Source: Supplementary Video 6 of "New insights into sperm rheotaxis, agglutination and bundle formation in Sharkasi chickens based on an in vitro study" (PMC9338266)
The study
Hens store sperm for weeks in narrow tubules of the oviduct, whose wall is too opaque to film through. Earlier work reported that stored bird sperm can clump together. The authors put fresh semen from Sharkasi roosters into a microfluidic channel with a cross-section close to that of an enlarged storage tubule, and study how the sperm move and behave in flowing fluid.

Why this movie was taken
It belongs to the part on how sperm behave towards each other and towards surfaces in the channel. Semen was diluted 1:40 in Beltsville extender. The channel is 200 µm wide, 20 µm high and 3.6 cm long, with flow driven by hydrostatic pressure (average kept at about 33 µm/s in the study; the speed and direction in this clip are not stated). Phase contrast, single panel, no stain or fluorescent marker. The two long, nearly horizontal lines are presumably the channel side walls. No clock or scale bar is visible; frame rate and real duration are not stated for this clip.

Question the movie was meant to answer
How do sperm in the channel move and interact with each other and with their surroundings over time?

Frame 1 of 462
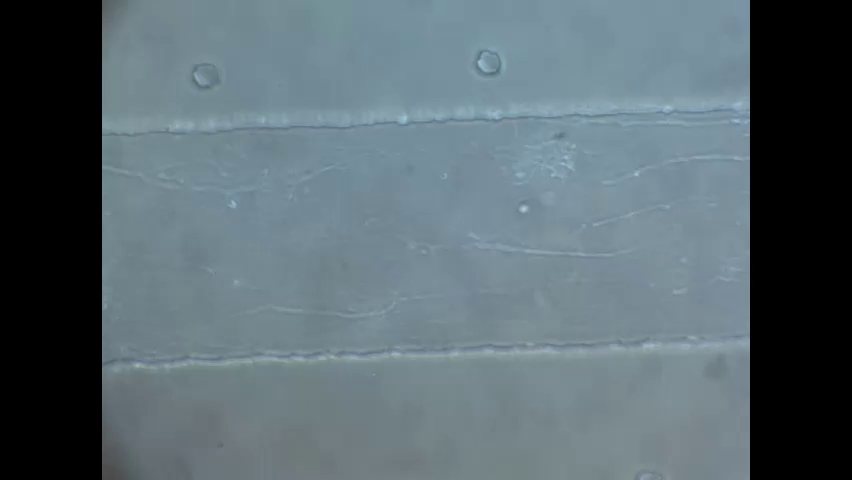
Rooster sperm are filmed here in a channel standing in for an enlarged sperm storage tubule, the narrow oviduct pocket where hens keep sperm alive for weeks. A fowl sperm is a slender cell about 90-100 µm long, with a thin, slightly curved head, a short midpiece with mitochondria, and a long flagellum whose dynein-driven bending waves propel it. In other work, flow and nearby walls reorient swimming sperm, often turning them upstream, and stored bird sperm have been seen clumped. The experiment asks whether sperm in flowing extender act alone, adhere to surfaces or associate with one another.

The population already looks unevenly distributed. Beside one side wall, many short, thin elements form a tangled patch roughly 50 µm across, probably sperm gathered together or held on a surface. Elsewhere, long threads lie mostly along the channel. Scaled to the 200 µm width, some reach about 130-150 µm, longer than one sperm, so they may be several cells joined or overlapping in line, although mucus-like strands or debris remain possible. Shorter, fainter elements between them could be single sperm. Lengthwise alignment fits flow acting on flexible cells or strands, but one frame cannot show swimming, attachment or flow direction.

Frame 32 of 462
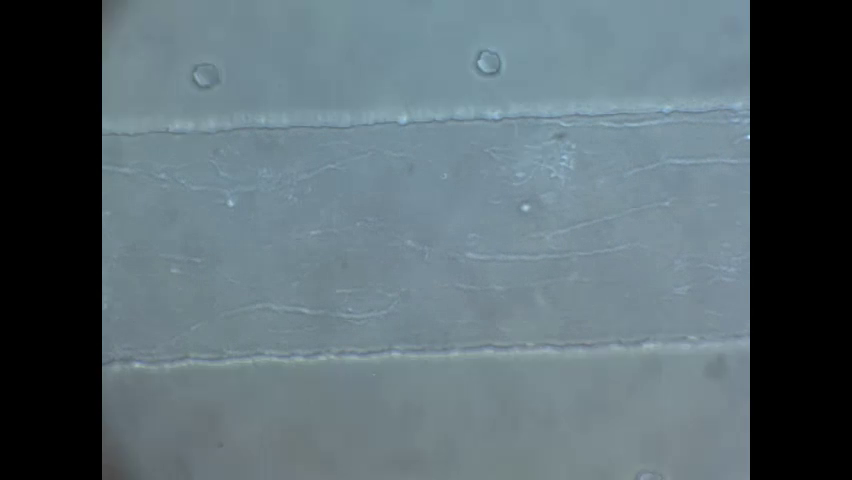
Two kinds of behaviour already coexist: the long sperm threads and the tangled patch hold their places, while single bright bodies travel past them. One body with a trailing thread, in the half of the channel nearer the opposite wall, moves about 55 µm along the channel, and a bright spot on the thread beside the patch moves about 22 µm the same way. Whatever carries or propels these bodies does not carry the threads off, so the threads probably belong to cells that are attached, or swimming hard enough to offset the flow. The short elements of the patch keep almost the same arrangement, as expected of cells stuck to a surface; beating is not visible there. Farther along the same wall a second, looser tangle of short crossing strands lies next to a bright particle that stays still. Its fine strands become clearer mainly because the first frame carries less detail.

The central thread begins frayed into at least two strands at one end, then becomes a smoother, differently curved line. That favours sperm lying side by side in a bundle, not only joined in line. Its neighbour keeps one end nearly fixed while the other lengthens from about 75 to 115 µm, perhaps as sperm slide along one another or more of the thread comes into focus. Passive flexing in flow remains possible, and flow direction is still unclear.

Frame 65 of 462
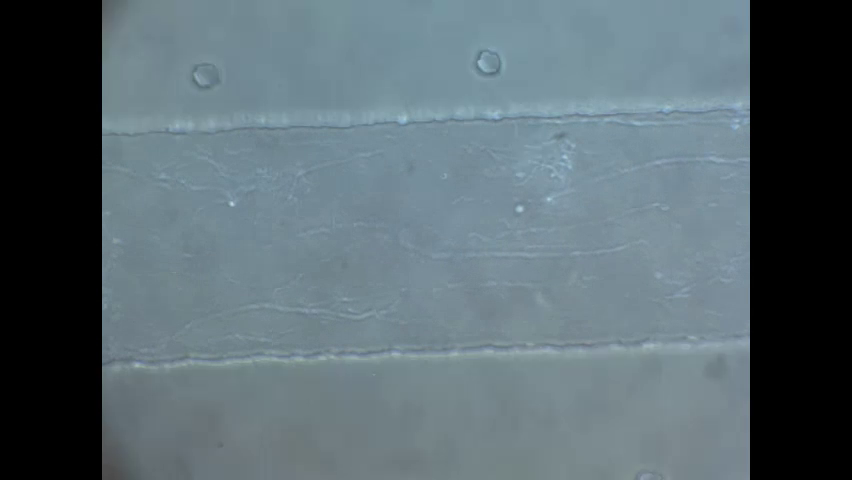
The thread-like groups keep one end in place while the other reaches farther along the channel, probably as overlapping sperm slide past one another or new cells join. The central group now spans about 215 µm, more than two sperm lengths, and again resolves into nearly parallel strands along part of its course, so it is more likely several staggered cells than one. Its thinner neighbour also extends but grows fainter, perhaps because its strands spread or leave focus. Near the tangled patch, a third thread gradually lengthens until its tip, marked by a bright spot, lies at the patch's edge; whether it attaches there is not visible.

All these free ends extend the same way, and a small round particle creeps about 6 µm in that direction. Weak flow past anchored groups could therefore be drawing them out, although active swimming would also fit. The patch itself stays put, supporting adhesion there.

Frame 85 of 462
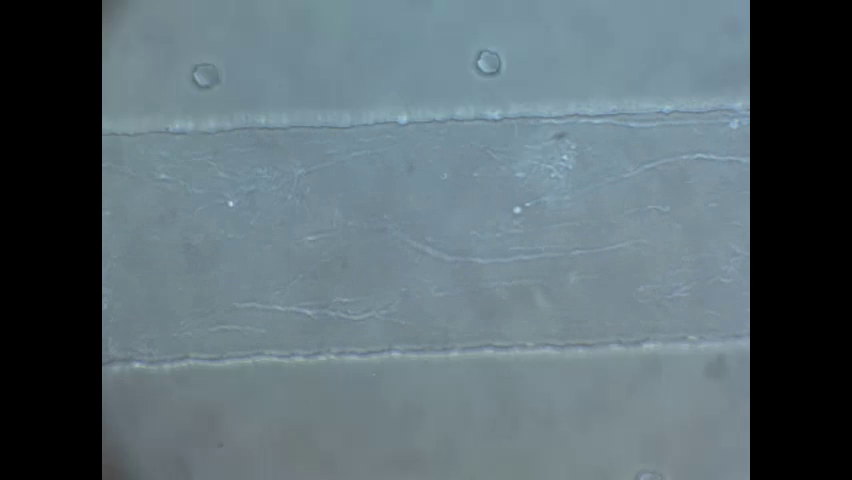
The sperm groups are still remodelling, and no longer all by extension, which suggests loose, reversible associations rather than fixed strands. The bright tip near the tangled patch does not settle there: it moves steadily past the edge, about 20 µm along the channel, and ends beside the small round particle, which has itself moved only about 2 µm. Weak drift alone therefore explains the tip's advance poorly. Sperm swimming or sliding at the front of the group is more likely, unless the particle is slowed by a surface.

The central group's parallel strands merge into a smoother, more curved line while its leading end swings toward the patch-side wall, consistent with flagella drawing together side by side. Its thinner neighbour breaks into faint pieces, and the group by the opposite wall loses its arched outer section, shortening from roughly 210 to 145 µm. Those sperm may have separated or left focus. The patch stays anchored.

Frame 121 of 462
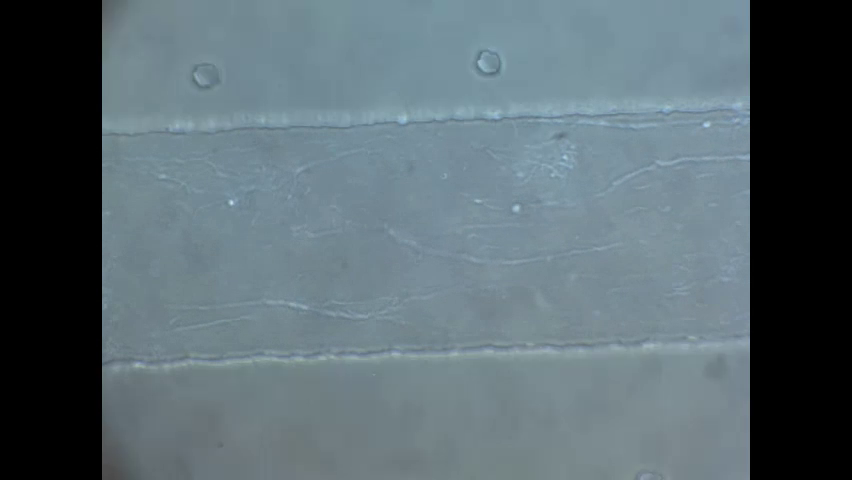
The sperm groups keep reshaping, and the group near the tangled patch now seems to lose its foremost member. Its bright tip passes the small round particle and travels about 45 µm beyond the previous position, trailing only a short thread, while the faint link behind it disappears and the remaining bundle ends well short of it. One or a few sperm have probably slid free, though a link lying out of focus is possible.

That particle hardly moves, but a bright spot beside the patch-side wall travels about 25 µm the same way. If passive, it reveals flow in that direction, with the round particle held at a surface, so I ruled out drift too readily before.

The group by the opposite wall re-extends about 55 µm, supporting reversible sliding or joining. The central group's rear draws forward about 20 µm while its front stays near its earlier place, so its rear is probably not a permanent anchor. The patch stays adherent.

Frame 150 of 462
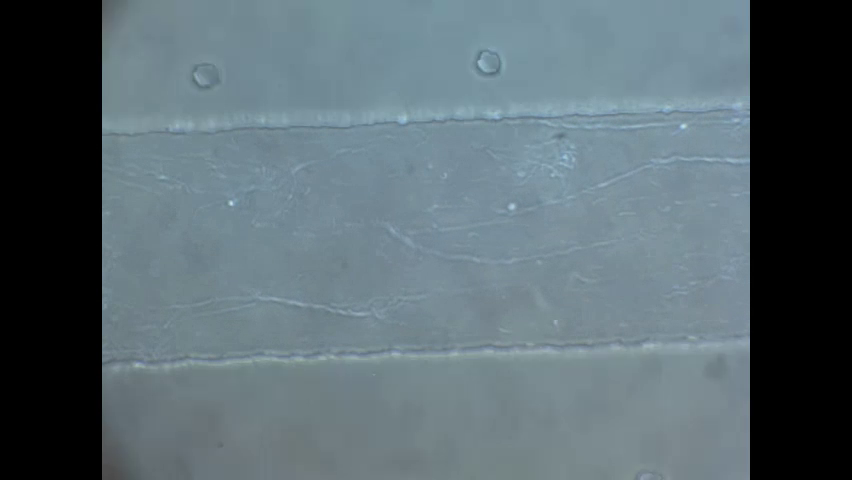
The foremost body of the trail has separated and goes on alone: its bright tip, with a short tail behind, travels another 35-40 µm at a fairly steady pace, about 25 µm to the side of the strand it left. Behind it the trail fills in. The bundle from beside the patch regains its link and runs past the round particle, where it overlaps a separate strand of about 90-100 µm, close to one sperm length. That strand already lay ahead of the particle and its front slides forward by roughly 40 µm. Together they span nearly 300 µm, so several sperm must lie staggered along the trail. One cell leaving while others close up is what loose association would give.

By the opposite wall, a separate strand runs up to the main bundle while the fork at the bundle's rear stays in place and its lower branch shortens. That fits side-by-side sliding and reversible association.

The bright spot beside the patch-side wall barely moves at first, then speeds up to cover about 20 µm along a thread there, while the round particle creeps only 4 µm, mostly earlier. Steady flow alone fits this poorly; sperm may be moving the spot, or it was briefly stuck. The patch stays put.

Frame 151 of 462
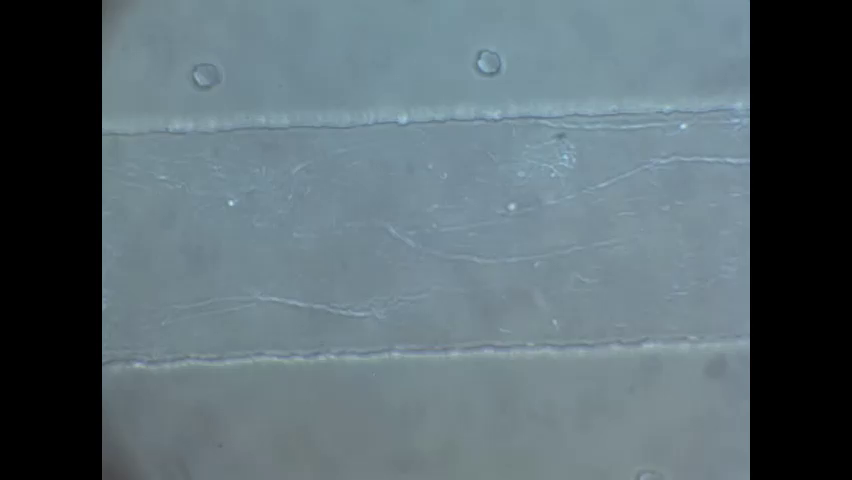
The sperm groups did not visibly reorganise over this single-frame step. The central group, the forked group by the opposite wall and the strong part of the trail near the tangled patch keep their positions and curvature, and the patch and both bright particles stay put. Pictures in this file mostly repeat for about three frames, so the step spans at most one new picture; it says only that remodelling by sliding or joining is slow compared with that interval.

Many faint elements do weaken at once, including the arched strand toward the rear of the channel and part of the trail beside the round particle. Unconnected sperm would hardly detach or leave focus together, so this is probably a video-encoding change. It also means that earlier fading or reappearance of faint links is weak evidence for sperm separating or rejoining; displacement of well-defined ends and forks is more reliable.

Where the separate strand runs close beside the main bundle by the opposite wall, a narrow gap seems to remain, so this may be close alignment without contact.

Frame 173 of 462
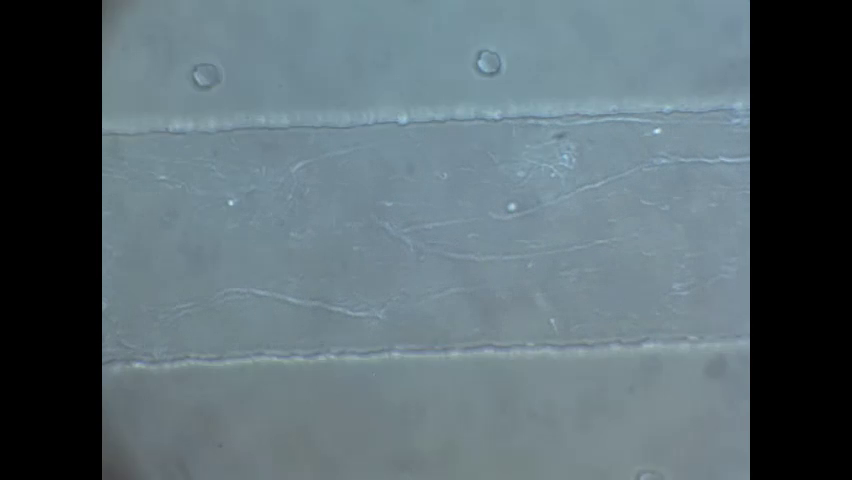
Sperm groups now converge as well as slide. The front strand of the trail, which already lay close to the central group, advances about 10 µm and touches it near its leading end, making a narrow Y. Flagella brought side by side could be held together by contact, fluid forces or sticky surface material, but a crossing at different depths would look the same. The strand's own rear is drawn forward by about 30 µm, leaving it close to one sperm length and opening a small gap to the bundle behind. That bundle keeps its hooked tip just ahead of the round particle; its link there only regains contrast.

The bright body that left the trail glides past this junction, about 40 µm farther on, with a thin tail trailing. It does not join either group, so a nearby group is not enough to capture a moving cell.

By the opposite wall, the crest of the group advances about 25-30 µm while its rear fork stays almost in place. The bundle therefore lengthens rather than drifting whole, as expected if sperm slide past one another.

The bright spot travels about 23 µm the same way, fastest at the end, and pulls clear of the wall thread, so my suggestion that sperm in that thread were moving it is weakened. Flow or its own attached cell could carry it. The round particle and patch remain fixed, probably by adhesion.

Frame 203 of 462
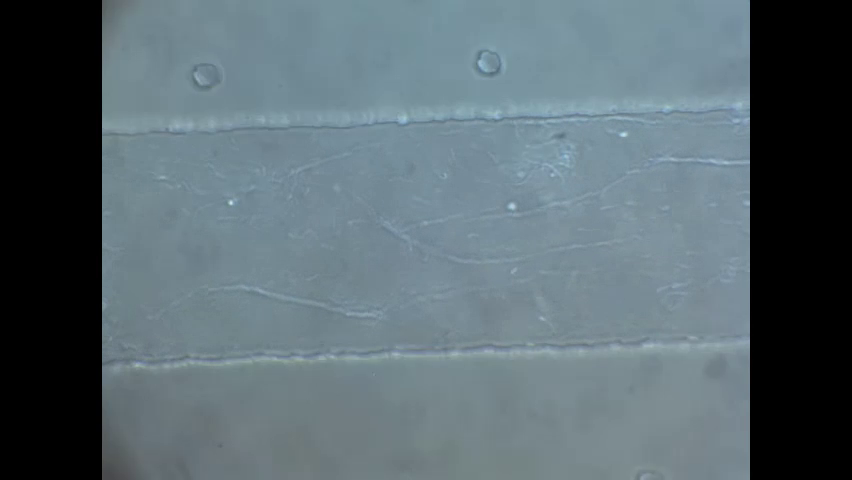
The Y between the trail and the central group persists, so contact between these sperm now looks more likely than a chance crossing, although different depths remain possible. The tip of the bundle behind slides about 20 µm forward and comes to overlap the strand ahead, so the trail again runs unbroken into the Y. It acquires shallow bends, as expected if staggered sperm advance with flagella still beating, though passive buckling could look similar.

The single bright body that left the trail advances about 45 µm and passes beyond the central group's leading end. A faint strand of about 50 µm now joins it to that end. This is probably the body's own tail, trailing behind as in a sperm moving head first, though a strand sliding out of the group could line up with it.

Toward the rear of the channel, short, nearly parallel elements gradually become a small loop. This may be a sperm curling its flagellum or a few circling at a surface.

The bright spot advances about 30 µm clear of the wall thread, supporting flow or its own swimming. Near the opposite wall, what is probably a single sperm creeps about 9 µm the same way, tail trailing. The patch and round particle stay fixed.

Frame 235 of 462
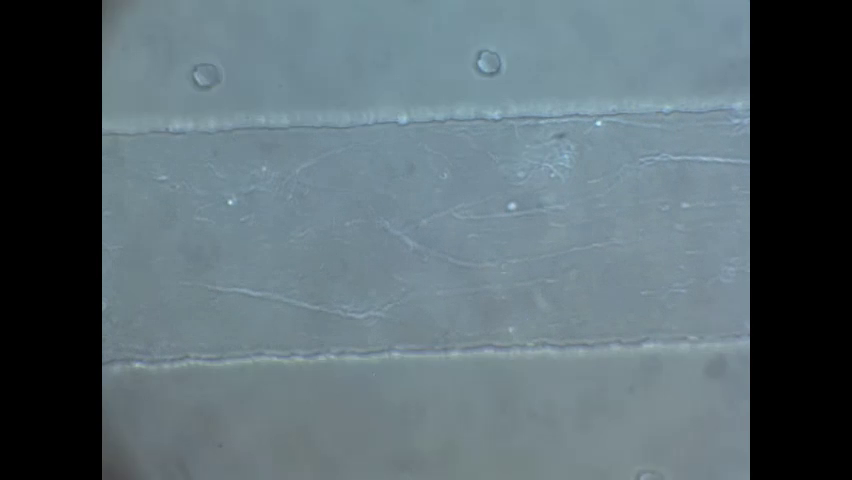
The trail of sperm from near the tangled patch comes apart, which supports loose association rather than one continuous strand. Its link first thins and breaks behind the round particle. The forward piece's distinct rear end then draws forward by roughly 45 µm, leaving a segment of about 100 µm, close to one sperm length. The rear bundle stays behind, its tip fraying into at least two strands. These displaced ends are better evidence for separation than fading alone, and sliding flagella or flow pulling on weak contacts could cause it. A fainter strand still reaches the Y.

The single bright body runs on for about 30 µm into the looser tangle ahead of the patch and is lost among its strands; a similar body then shows on the tangle's far side. If they are the same cell, it was not captured there.

By the opposite wall, the group loses its arched front and straightens while its bend advances about 13 µm, probably as its sperm slide or realign. The small loop reopens, so any curling was reversible.

The bright spot moves about 23 µm, increasingly sideways until it meets the wall thread, with a short tail now visible. That favours a swimming or tethered sperm over simple drift. The probable single sperm nearby covers about 27 µm. Patch and round particle stay fixed.

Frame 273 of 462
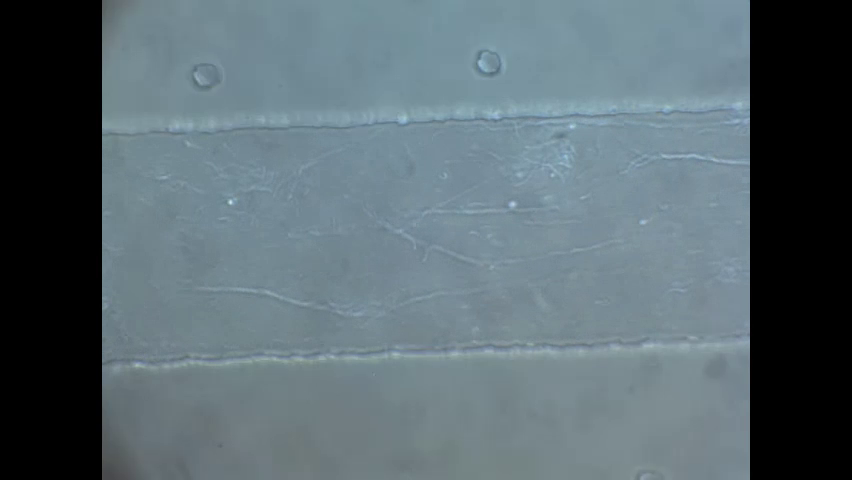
Sperm keep advancing through the groups by loosening and realigning, so these look like traffic lanes of loosely associated cells more than lasting bundles. The detached trail segment pushes its front about 25 µm toward the Y while its rear moves only about 6 µm. It is now about 120 µm, longer than one sperm, so it probably holds at least two cells sliding apart. The bundle behind advances about 15 µm and its tip opens into a clear fork, consistent with flagella separating. At the Y, the short strands projecting sideways from the central group stand out more clearly, perhaps free heads or tails.

By the opposite wall, a following strand lengthens to meet the bend, though depth could mimic contact.

Several single bodies pass the lanes without joining them. One comes out of the looser tangle ahead of the patch and travels roughly 65-70 µm toward the patch-side wall. Another drifts obliquely about 40 µm at a steady pace. The bright spot creeps about 12 µm along the wall thread, then covers as much again in a few frames. Weak flow plus intermittent sticking or swimming fits all three. The patch and round particle remain fixed.

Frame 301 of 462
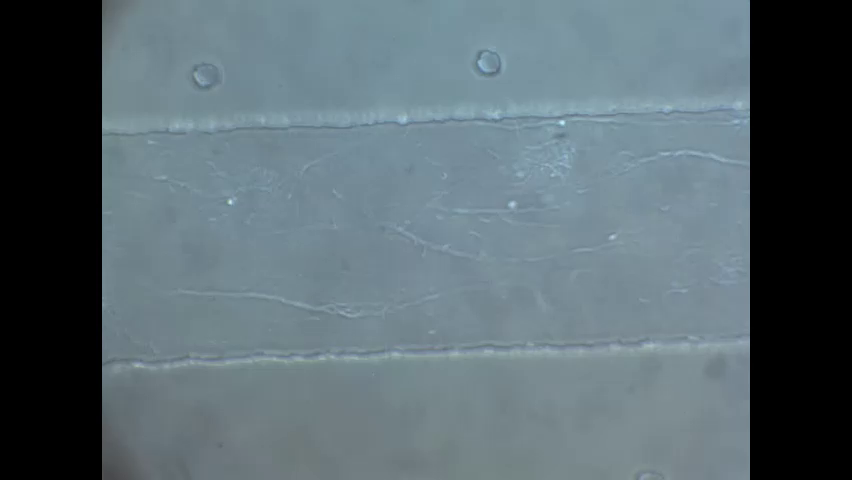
The sperm groups keep creeping forward by internal sliding, while single bodies beside them move or stop independently, so no uniform flow simply carries everything. By the opposite wall, the group's leading end advances about 20 µm and its bend about 15 µm, probably as overlapping sperm slide forward. The central group stays nearly in place, but its kink shifts about 5 µm and relaxes into a smooth arc, as expected if flagella realign side by side.

The bright spot on the wall thread moves about 10 µm, then halts next to the patch, probably by sticking. The other bright body moves steadily and obliquely about 30 µm, nearly reaching the central group's rear; contact is not yet evident. The probable single sperm near the opposite wall covers some 39 µm, faster later. The patch and round particle remain fixed.

Faint strands at the Y and the trail's front weaken together only at the end, resembling the earlier encoding change, so they do not show sperm separating.

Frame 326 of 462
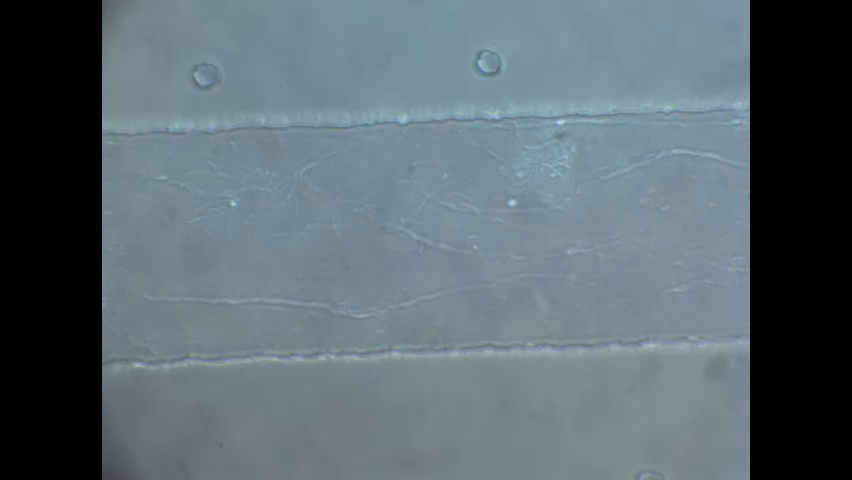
The sperm lanes are closing gaps, which supports groups that break and reform as individual cells move up, but a single body passing through does not become a member. The steadily drifting bright body reaches the central group's rear and crosses it obliquely for about 35-40 µm. It turns from a compact spot to a duller, elongated form while it overlaps the strand, yet its heading and pace hardly change. A cell captured by its neighbours should slow or turn, so it is more likely passing over or under them.

By the opposite wall, the leading end advances about 20 µm while the bend hardly moves, and the following strand gradually becomes continuous with it. At about 365 µm overall, this lane must contain several staggered sperm. The rear bundle near the patch also extends about 30 µm, nearly regaining the detached segment, whose front has splayed into two strands, probably as flagella separate.

The probable single sperm near the opposite wall covers about 45 µm along the channel, growing fainter but still traceable, at the brisk pace it reached after its earlier pause. Swimming, or flow after release from a surface, would fit. The halted wall spot, patch and round particle stay in place, consistent with adhesion.

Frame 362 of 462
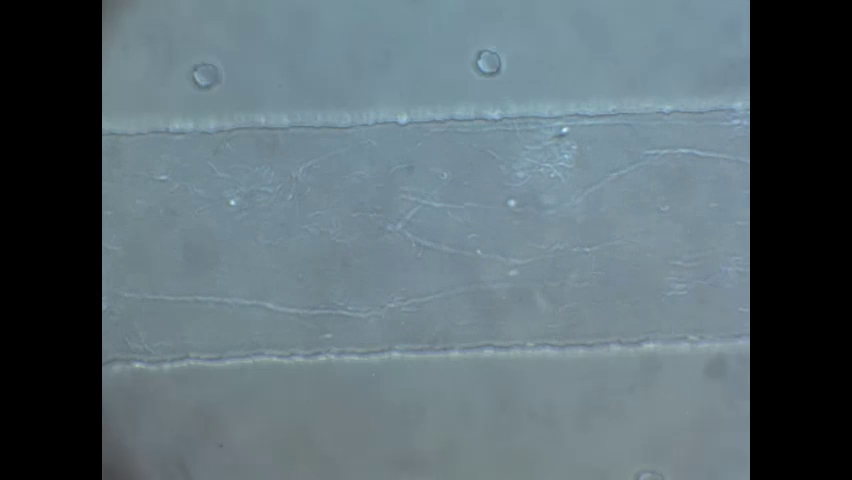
The sperm lanes are again taking up followers, while the single bodies pass them by. The drifting bright body regains its compact form and comes out on the far side of the central group after about 55 µm at a fairly steady pace, by drift or swimming.

As it clears, the following strand closes the gap to the central group's rear, forming one shallow V, probably as sperm slide forward. The detached segment's front advances about 35 µm, splays into two and reaches past the oblique strand at the Y. Crossing it freely suggests that the two lie at different depths or hold each other only weakly. Near the patch, the rear bundle resolves into a thick part that ends bluntly and a thin, straight strand continuing ahead, as if its leading sperm are slipping out.

By the opposite wall, the leading end gains about 20 µm while the bend holds, and the probable single sperm between lane and wall covers about 45 µm. The halted wall spot shifts about 7 µm sideways onto the patch edge, which flow along the channel explains poorly; beating sperm there may tug it. Patch and round particle stay fixed.

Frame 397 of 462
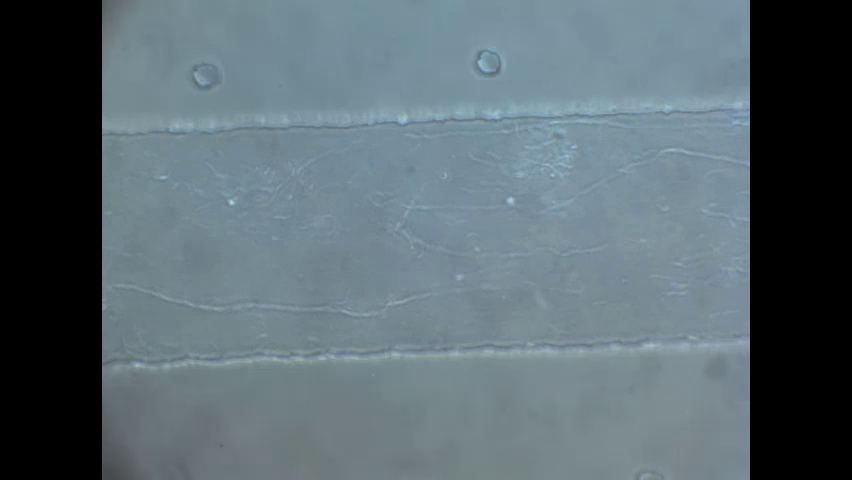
The sperm lanes are zipping together and drawing forward, which fits staggered cells sliding until their flagella lie side by side. Near the patch, the thick strand's blunt free end soon folds against the thin one, leaving a smooth arc whose tip gains about 25 µm and frays again. Earlier I read the thin strand as sperm slipping out; here the two rejoin. Ahead, the detached segment gains a straight thread back to the round particle, so the trail is almost continuous again.

The central group's V flattens. Its faint last 25 µm or so at the rear vanishes only at the very end and in one step, so that is weak evidence for sperm drawing forward. By the opposite wall, the fork closes, the lane becomes wavier and its leading end comes to within about 10 µm of the edge of view. Followers may be pushing on sperm ahead, though flow could bend it too. A fresh strand enters from the rear.

The drifting bright body travels about 45 µm steadily, now nearly along the channel, which favours flow, though swimming remains possible. The probable single sperm near the opposite wall covers about 55 µm. The wall spot stays by the fixed dark mark at the patch edge until its brightness drops abruptly at the end, which one picture cannot separate from a flicker. Patch and round particle stay fixed.

